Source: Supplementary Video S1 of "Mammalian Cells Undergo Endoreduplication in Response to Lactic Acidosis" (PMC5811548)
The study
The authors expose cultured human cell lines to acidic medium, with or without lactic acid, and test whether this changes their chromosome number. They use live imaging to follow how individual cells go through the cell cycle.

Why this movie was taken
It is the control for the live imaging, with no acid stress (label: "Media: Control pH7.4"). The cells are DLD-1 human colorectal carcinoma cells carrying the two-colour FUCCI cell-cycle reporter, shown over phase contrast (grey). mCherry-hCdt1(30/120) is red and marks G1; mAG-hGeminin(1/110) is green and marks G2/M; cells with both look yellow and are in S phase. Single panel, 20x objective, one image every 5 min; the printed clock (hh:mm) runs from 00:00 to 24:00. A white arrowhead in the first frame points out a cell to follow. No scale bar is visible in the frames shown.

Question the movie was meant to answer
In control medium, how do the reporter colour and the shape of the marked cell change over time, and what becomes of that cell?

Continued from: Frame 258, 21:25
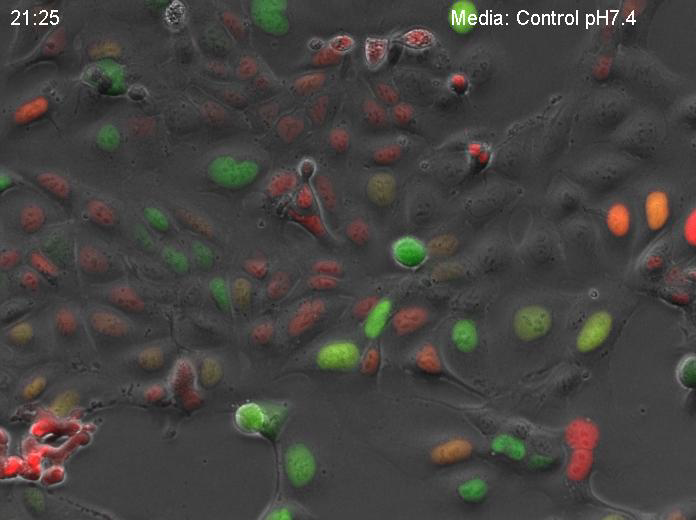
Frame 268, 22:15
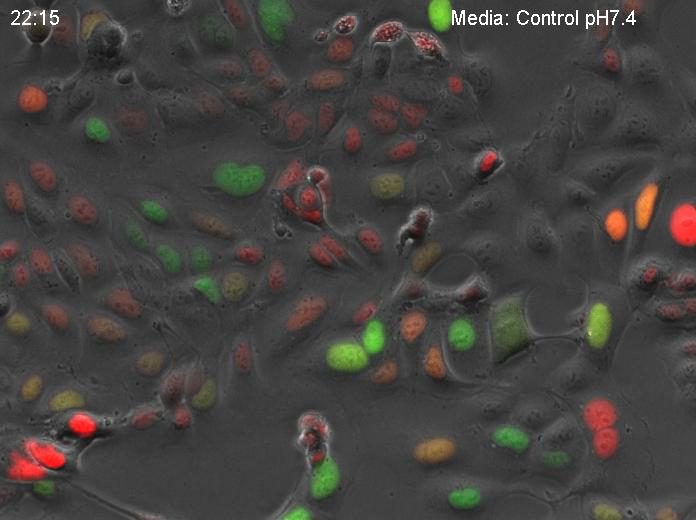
The giant Cdt1-rich cell appears to have divided in more than two directions and survived. Its branching lobes gather by 21:40 into compact bodies, and by 22:15 three bright Cdt1-positive nuclei lie in spreading cytoplasm. This favours a multipolar division over death, though how many cells separated is unclear.

The two geminin-only spheres leave mitosis differently. The central one loses geminin at about 21:40 and pinches into two lobes at 21:45, then blebs as a dark, irregular body. The one by the lower gap deforms from about 21:30, clears geminin only by 22:05 and leaves several Cdt1-positive fragments; abnormal exit or death are both possible. The cell with the dark inclusion is also geminin-free by 21:55, without clear daughters.

A faint double-positive cell near the central sphere spreads its reporter by 21:35, contracts without fully rounding, and by 22:15 is two Cdt1-positive bodies joined by a bridge, probably daughters. To its right, a large flat double-positive cell loses its nuclear outline between 21:40 and 21:50, then retracts but stays tethered to its neighbour, keeping diffuse geminin.

The upper product of the angular cell flattens, so it survives. The marked cell's daughters are now clearly double-positive.

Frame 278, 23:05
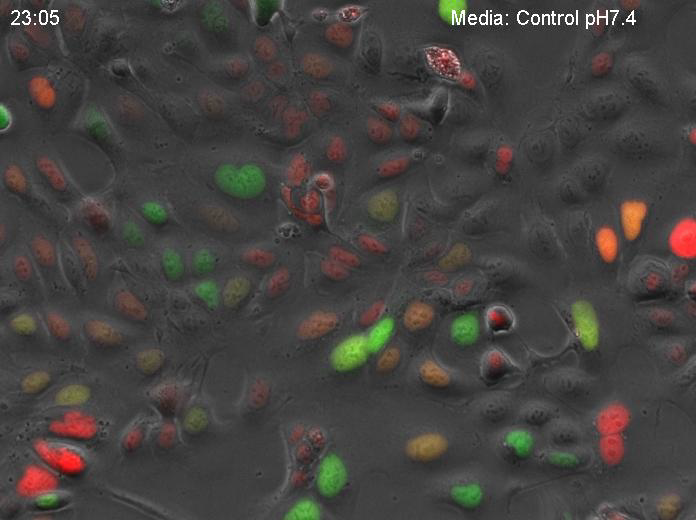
The large tethered double-positive cell completes mitosis without fully rounding, in the same order as the other cells that stayed attached. It contracts from a flat sheet to a wedge by 22:40, still filled with both reporters. By 22:50 it has split into two daughters with Cdt1 reporter but no evident geminin, so APC/C destroyed geminin within about ten minutes. The daughters part at 22:55, and by 23:05 their diffuse Cdt1 signal is compact, probably re-imported as nuclear envelopes re-form. They separate across the tether, which stays attached to the neighbour.

Three doubtful exits now look more like survival: the dark, blebbing central body re-flattens by 22:30, the Cdt1-positive fragments by the lower gap settle into a spread patch with several small nuclei, suggesting faulty segregation, and the angular cell's lower product spreads around one Cdt1-positive nucleus. The speckled, dense bodies left by the brightest geminin cell do not spread, still favouring death.

In the left island, a geminin-only cell releases its reporter by about 22:50, probably entering mitosis. The marked cell's two daughters stay flat and keep gaining geminin as Cdt1 slowly falls.

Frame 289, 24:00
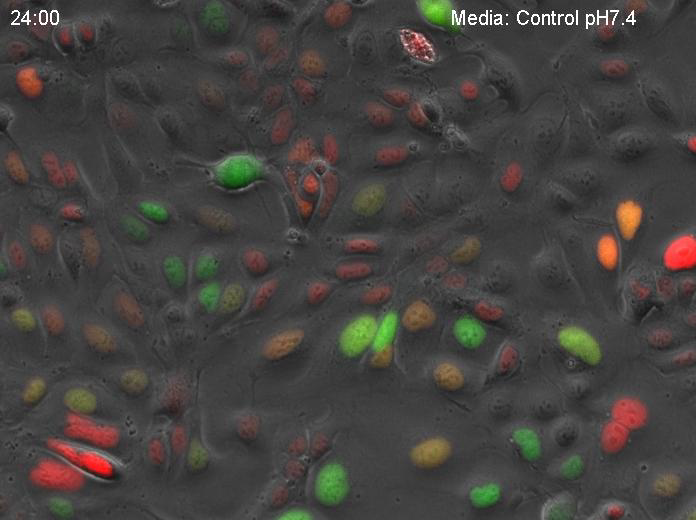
The large bilobed geminin-only cell in the left island enters mitosis as the movie ends. Its nuclear signal blurs into the cytoplasm by 23:30, probably at nuclear envelope breakdown, and by 24:00 it has contracted into a phase-bright spindle shape, still geminin-positive and tethered by thin processes.

Ordinary divisions continue. A double-positive cell at the upper left rounds by 23:15–23:25 and becomes a Cdt1-positive pair by 23:50. Below it, a Cdt1-positive cell rounds by 23:15 and separates into two at 23:30. The geminin-only cell that released its reporter around 22:50 goes dark by about 23:30 without clear rounding, so its outcome is uncertain.

The tethered cell's daughters flatten in G1, their Cdt1-positive nuclei elongating while the tether disappears and neighbours close the gap. The dense granular body never re-spreads, favouring death.

The marked cell's two daughters end as flat, separate, double-positive cells, with geminin about half as strong as Cdt1, so both are starting a second round of replication after one division. The cell that earlier lost geminin without dividing is double-positive too, but as a single cell with an enlarged nucleus. Control cells usually lose geminin at division, with that exception and some abnormal exits.

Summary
These DLD-1 cells cycle out of step, and two ubiquitin ligases set their reporters. From other work, APC/C-Cdh1 destroys the geminin fragment and SCF-Skp2 the Cdt1 fragment (PMC10958192), so Cdt1 stands alone in G1 and geminin accumulates once APC/C shuts off. In the marked cluster, Cdt1-positive nuclei gain geminin over many hours while flat. From about 14:15 these cells enter mitosis: geminin spreads through the cell, probably at nuclear envelope breakdown, the cell contracts, geminin disappears within about 5–20 minutes, consistent with APC/C activation at anaphase, and Cdt1-positive daughters spread. Several cells enter mitosis with Cdt1 still present (01:30, 13:50, 22:50 and the marked cell), so overlap here does not always mean S phase.

Many cells round and divide neatly, but others bleb, deform or stay tethered. The teardrop-shaped cell that divided by 20:15 shows that an attached process need not prevent division. Some distorted cells yield several nuclei, and a dense granular body at 24:00 probably died. The sheet keeps filling, so the population proliferates despite these exits.

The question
The marked cell goes through one full cycle with a single division. It is flat and Cdt1-only at 00:00. Geminin first rises at about 02:20–02:30, equals Cdt1 by about 09:30 and dominates until 14:55, while the cell stays flat and its nucleus roughly doubles in area. Both reporters disperse at 15:00–15:10, and the cell is a sphere by 15:35. It elongates, loses geminin between about 16:20 and 16:30, and splits into two, blebbing as it does so. Both daughters carry Cdt1 alone, flatten by about 18:35, and regain geminin from about 20:45, ending flat and double-positive at 24:00. So replication was followed by mitosis and two surviving daughters. This is continuous tracking of one cell; FUCCI does not show whether its chromosomes segregated equally.

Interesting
1. A double-positive cell at the lower edge of the marked cluster loses geminin slowly, from about 03:20 to 06:15, with steady Cdt1, one flat nucleus and no rounding. It stays Cdt1-only for about ten hours, then regains geminin. I am fairly sure it skipped mitosis, which would double its genome even without acid. In other cells, G2 DNA damage causes such bypass through p53 and p21 (PMC12316910); the trigger here is unknown. Live histone imaging, DNA content and a damage marker, with an unilluminated control, would test it.

2. A giant Cdt1-rich cell holds two nuclei that came together by about 08:20, one of them from a cell that divided at 05:35. They release their reporter together at 20:05; the cell rounds, branches by 21:25 and leaves three bright nuclei by 22:15. Multipolar division of a binucleate cell is likely, and cell fusion could have made it. I am moderately sure, since membranes are not labelled. Membrane, histone and centrosome markers would test it.

3. A daughter of a 05:10 division settles on a large geminin-positive cell, whose nucleus bends around it from about 08:10 until both leave view near 14:30. Engulfment is likely, but the host's division was not seen. Another geminin-only cell enters mitosis at 21:15 with a dark body in its curved nucleus and gives no clear daughters. Elsewhere, entosis-like cell-in-cell structures go with longer mitosis and faulty cytokinesis, which ROCK inhibition relieves (PMC9816111). Confocal membrane and lysosome labelling with ROCK inhibition would test both steps.

